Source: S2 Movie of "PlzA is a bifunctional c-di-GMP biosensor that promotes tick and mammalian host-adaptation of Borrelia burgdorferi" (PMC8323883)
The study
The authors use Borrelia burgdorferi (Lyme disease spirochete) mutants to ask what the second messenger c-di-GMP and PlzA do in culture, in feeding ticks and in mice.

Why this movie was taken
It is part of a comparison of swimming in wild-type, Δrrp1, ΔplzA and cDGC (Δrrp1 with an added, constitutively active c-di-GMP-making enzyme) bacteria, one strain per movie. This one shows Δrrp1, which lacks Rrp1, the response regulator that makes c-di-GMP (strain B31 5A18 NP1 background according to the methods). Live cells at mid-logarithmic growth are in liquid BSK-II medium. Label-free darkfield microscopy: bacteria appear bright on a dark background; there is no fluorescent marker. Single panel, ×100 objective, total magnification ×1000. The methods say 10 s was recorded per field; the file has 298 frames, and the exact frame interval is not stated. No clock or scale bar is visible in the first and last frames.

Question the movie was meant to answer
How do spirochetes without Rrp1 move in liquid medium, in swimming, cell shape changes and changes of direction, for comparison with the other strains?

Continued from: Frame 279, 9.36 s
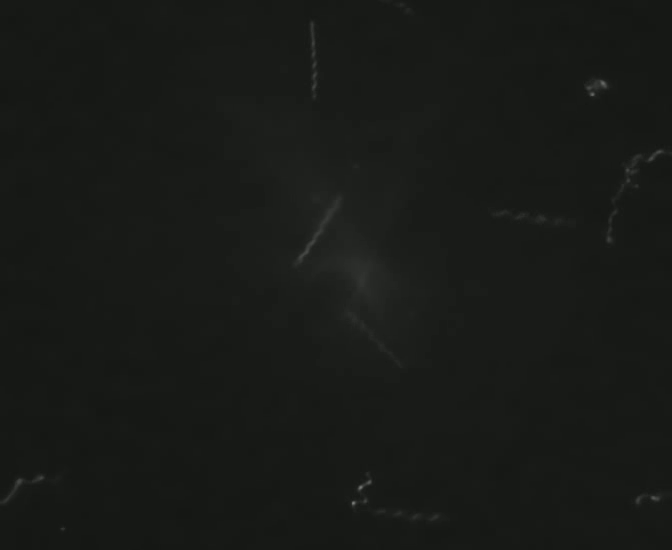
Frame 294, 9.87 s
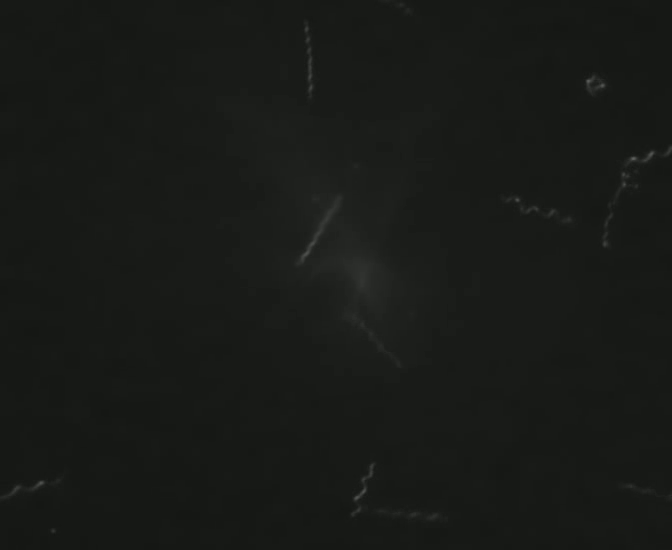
Two Δrrp1 cells restart their waves in the opposite direction after a pause, so motor reversal continues without Rrp1. The short wavy cell leaves its flex near 9.5 s, lengthens beside the bottom cell, and now passes its wave toward that neighbour at roughly 4–5 per second, opposite to the wave of its earlier run. Mainly its formerly trailing end moves outward, so the wave has reversed but travel has not yet clearly followed. The right-margin cell, still until about 9.3 s, now sends its wave away from the field edge instead of toward it.

The lower-left cell begins to open its held elbow by about 9.53 s and then carries one extended wave, its inner end near its old place. The cell at the lower right edge loses its hook over the same tenth of a second and then reaches farther in as a thin wave, probably unfolding.

The long cell right of the haze deepens its bends and shortens while pivoting about one end, again without a run. The compact object shows an open ring at 9.87 s, supporting a coiled spirochete.

Over about 10 s, these cells make waves, stall and reverse them. Few cells turn this into travel; attachment and the small sample leave the cause open.

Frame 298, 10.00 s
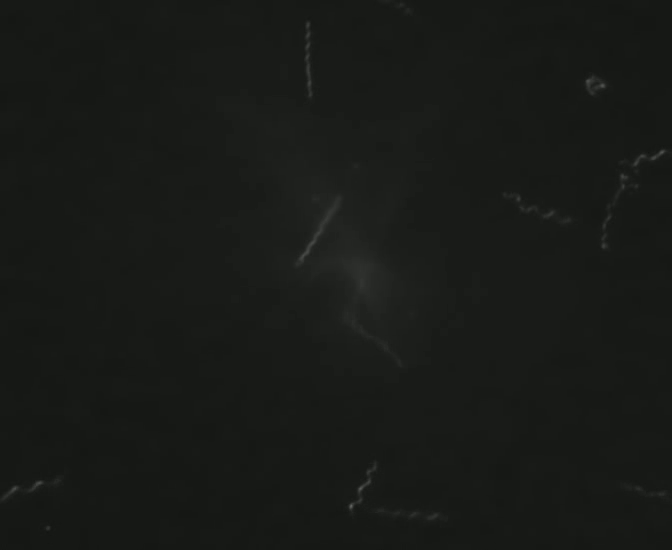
The lower-left Δrrp1 cell is passing a bending wave along its body toward its inner end, so it again drives a coordinated wave after its flex, in the same direction as after its first recovery but faster. Its bends advance about a quarter of a wavelength per frame, so by 10.00 s each lies near where its neighbour was at 9.87 s. That is roughly 7 waves per second, close to the rates in the short wavy and bottom cells, and suggests that the motors turn briskly without Rrp1. The wave should push the cell outward, yet the visible end hardly moves. The interval is too short, and the other end too hidden, to say whether thrust is failing or the cell is attached.

The faint cell bows, straightens and bows again over about 0.1 s, a similar rhythm. Its repeated bowing is therefore probably ordinary wave rotation, not repeated motor switching. The short wavy cell continues its reversed wave at roughly 4 per second beside the bottom cell, and the right-margin cell likewise keeps its wave running away from the field edge, but neither travels visibly in this interval.

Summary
*B. burgdorferi* moves by rotating periplasmic flagella that bend the cell body. Coordinated bundles send one wave along the cell, while opposed bundles flex it. Without Rrp1 these cells still do both, and they switch between them. Most carry waves at roughly 4–8 per second, interrupted by pauses in which the bends deepen or stand still for about 0.3–1.3 s.

Waves can restart in the opposite direction. The short wavy cell sends its wave away from the bottom cell at 0–0.3 s, flexes, sends it toward that cell at 1.7–3.6 s, flexes, sends it away again at 4.6–8.0 s, flexes, and reverses once more after 9.5 s. The long cell right of the haze reverses its wave across a flex at 3.0–3.5 s, and one right-margin cell across a pause at 8.7–9.3 s. The bottom cell pauses at 7.05–7.45 s and resumes the same way.

Only the short wavy cell clearly runs, by nearly a body length at 4.85–7.78 s, opposite to its wave, before stalling beside the bottom cell. Its earlier reversed wave moved it back by less than a tenth of its length. The top cell also creeps slowly along its axis. Free objects share a slow sideways drift, which explains only part of these paths. The lower-left cell unfolds a loop by 1.08 s and later bends and reopens repeatedly.

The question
The movie answers partly. Δrrp1 cells make coordinated waves, flex, and reverse wave direction, so Rrp1 is not strictly required for motor rotation, switching or a slow run, though single motors are not seen. Earlier work disagrees on this mutant: one study is cited as finding failure to reverse (PMC4013479), another saw no apparent motility defect (PMC3128128). A long run back after a reversal is not seen here. Several cells hold position while free objects drift, so they are probably attached, and few cells over 10 s cannot establish reduced swimming. The wild-type movie shows only two cells, which also alternate between moving and stationary waves, with one advancing. It gives no sharp contrast; attributing any difference to c-di-GMP needs many tracked cells of each strain.

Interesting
1. Reversals are separated by a flex or pause in which the bends stop. This could mean that the two poles switch one after the other, passing through a state of opposed torque. I am confident of the wave reversals, less of their cause. Faster imaging with labelled flagella at each pole would test it.

2. The long cell pivots through nearly a quarter turn about one end (0.00 to 10.00 s) although its wave runs. This could mean adhesion at or near one pole, with thrust or drift turning the cell. I am fairly confident of the pivot, less of its cause. Passivated glass, controlled flow and labelled adhesins would test it.

3. The lower-left cell holds bent shapes for up to about a second, then opens within about 0.2–0.3 s (5.49–5.82 and 8.38–8.55 s). The bend may store elastic energy that a motor change releases. I am moderately confident of the timing, and the mechanism is a guess. Labelled flagella compared with locked-motor mutants could separate torque from recoil.

4. The compact object looks like a ring or loop at 6.94–7.04 and 9.87 s but never extends. It may be a persistently coiled spirochete, damaged or stressed. My confidence is low to moderate. Viability dyes, three-dimensional imaging and coil counts across strains would test this.

